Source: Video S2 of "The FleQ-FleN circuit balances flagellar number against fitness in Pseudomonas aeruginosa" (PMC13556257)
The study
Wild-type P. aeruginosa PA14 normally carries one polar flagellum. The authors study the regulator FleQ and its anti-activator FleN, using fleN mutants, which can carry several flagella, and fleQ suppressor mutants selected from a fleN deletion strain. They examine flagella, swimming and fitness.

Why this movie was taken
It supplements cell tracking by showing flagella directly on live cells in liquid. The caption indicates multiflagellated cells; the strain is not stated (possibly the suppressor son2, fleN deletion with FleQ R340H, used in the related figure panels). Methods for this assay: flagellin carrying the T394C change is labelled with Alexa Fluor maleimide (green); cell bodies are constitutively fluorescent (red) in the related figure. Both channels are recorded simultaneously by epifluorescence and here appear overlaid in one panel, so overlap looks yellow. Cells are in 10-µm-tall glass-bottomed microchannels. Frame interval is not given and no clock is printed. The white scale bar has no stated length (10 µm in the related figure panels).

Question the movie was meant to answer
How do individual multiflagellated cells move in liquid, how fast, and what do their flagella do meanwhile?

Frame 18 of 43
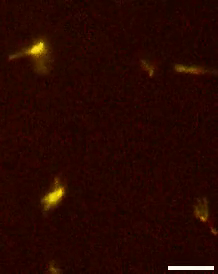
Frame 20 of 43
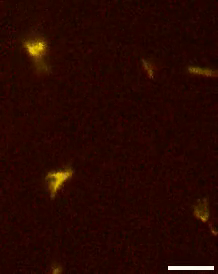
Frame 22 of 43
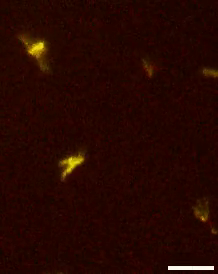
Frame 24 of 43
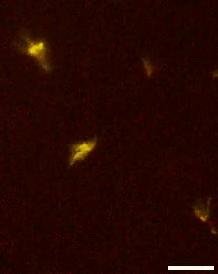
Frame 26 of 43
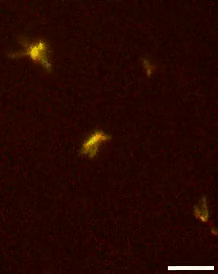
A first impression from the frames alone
Several separate cells shift along the same field axis at similar times, so a changing liquid flow may contribute to the motion. Seen in frames: around 20-29 the swimmer's sideways speed stays near 1.1-1.3 µm per frame while its speed toward the top edge falls from about 1.7 to 1.0. The slim cell's course bends slightly toward the bottom edge, the lower-edge cell slips out of view, and the upper-left cell's strand sweeps downward. After about frame 32 the signs reverse. The swimmer's upward speed rises to about 2.3 µm per frame with little sideways change, the upper-left cell's free end swings upward, and the lower-edge cell (or another) moves up into view. The held spots stay fixed, which argues against stage drift. Inference: a weak, time-varying flow in the microchannel could explain part of the late speed-up and of the pivot, which the notes treat as separate events. The coincidence may be chance, and the cadence change in the swimmer favours an intrinsic motor change instead.

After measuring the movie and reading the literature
No clear sign that flow links cell movements
Several bacteria in this short movie change their motion along the same direction at roughly similar times, but none of the five other objects clearly moves along with the fast cell, so a shared liquid flow is not shown; no freely moving object is in view when that cell speeds up, so a weak flow then cannot be tested.

The test that would settle this cannot be run: after frame 24 no freely drifting object is in view. What can be tested does not show a shared flow: of five other objects, none clearly moves with the fast cell through both of its phases.

The fast cell slows from about 40 to 29 µm/s between frames 21 and 29, then reaches about 55 µm/s by frame 38, while its heading swings from 62° to 31° and back to 59°. The early loss of upward speed is partly a turn; the late gain is a real rise in projected speed.

The slim cell is the only free flow reporter, and it gives one sign in favour of flow. Its tail, unaffected by the image edge, drifts downward faster in frames 20-24 (0.265 µm per frame) than in 16-20 (0.06), as the first reader said. But its body tilts by the same angle, about 10°, so it may simply be swimming where it points. The change is also small beside the fast cell's swing of about 1.5. In earlier frames its velocity does not follow the fast cell, and the same fit finds synthetic shared motion when added.

The upper-left cell is not carried. Between frames 31 and 37 its left part rises about 15 pixels while its right end moves about 1: a pivot. Its velocity resembles the fast cell's most when it leads by 3-4 frames (r=0.80, p=0.017), against 0.47 (p=0.12) at zero lag. Flow should act on both at once (inference).

The fan-shaped cell stays within 0.35 pixels, excluding stage drift. Its free flagella dip by about 1 pixel in frames 21-24, again the predicted direction, but recover by 26-29 and do not track the fast cell (r=0.09, p=0.83). The lower-edge object returns elsewhere with another shape and is almost still from frame 39. The small held cell adds no matching motion.

Why the fast cell speeds up is untested here. The authors say its flagella cohere, and strands look tighter late on. But the measured outline has not narrowed in frames 34-37, when speed is already high, and narrows only in 38-41; brightness falls 41% as well, so focus or dimming confounds it.

The paper describes no flow control for this assay; a P. putida study measured and subtracted flow. Independent motions are the best reading, about 75%; weak flow, about 18%, remains a caveat to the reported speed.

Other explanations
1) Weak flow adding a small part, early (20-24) or late (after 32): about 18%. FOR: slim tail and tuft shift the same way in 20-24; nothing free tests the late phase. AGAINST: slim course fits its own axis; tuft recovers by 26-29, when the swimmer's upward speed is lowest; no late positive sign.
2) Flow causing most of the change: about 3%. Needs a swing near 1.5 µm/frame (30 µm/s); the largest same-sign change in the free cell is about 0.2.
3) Swimmer disturbing neighbours: about 1%; at least 23 µm from the upper-left cell in frames 18-43, which leads.
4) Stage drift: under 1%.
5) Change of depth altering projected speed and focus: a possible contributor to the swimmer's own record (brightness falls), not a shared cause; it overlaps with the main explanation. Other: about 2%.

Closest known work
Nearest opened: PMC13507449, P. putida with labelled flagella in imposed shear flow; flow is measured from nonmotile cells in separate recordings and subtracted. Same imaging idea; there flow is deliberate and measured, here it is only suspected. PMC13556257 (source, opened): same speed-up, attributed to flagella. PMC5711944 (opened): P. putida swims more slowly in wrapped mode (15.5 µm/s) than pushing or pulling, so intrinsic speed change is ordinary; other species. PMC12802323 (opened): flow bends flagella of held P. aeruginosa at 800 /s; shows held flagella can report strong imposed flow. PMC13742569 (abstract only): more flagella help E. coli against imposed flow. Left as new: nothing biological, only the remark that this movie lacks a flow control.

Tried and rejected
My first draft called the slim cell's sideways speed flat and endorsed the authors' bundling cause; the unclipped tail and the shape measurement did not support either, so both were withdrawn. Lag-searched r=0.80 (p=0.017) not taken as shared flow because one cell leads by 0.15-0.2 s and there are only a few slow swings. Slim-swimmer r=-0.76 over frames 1-24 not used as evidence: both series are trends and the track includes overlap and clipped frames. Quadratic fits of slim acceleration (16-22: 0.044±0.017; 17-22: 0.008±0.009 µm/frame²) depend on the window and are inconclusive. Red-excess body tracking too sparse.

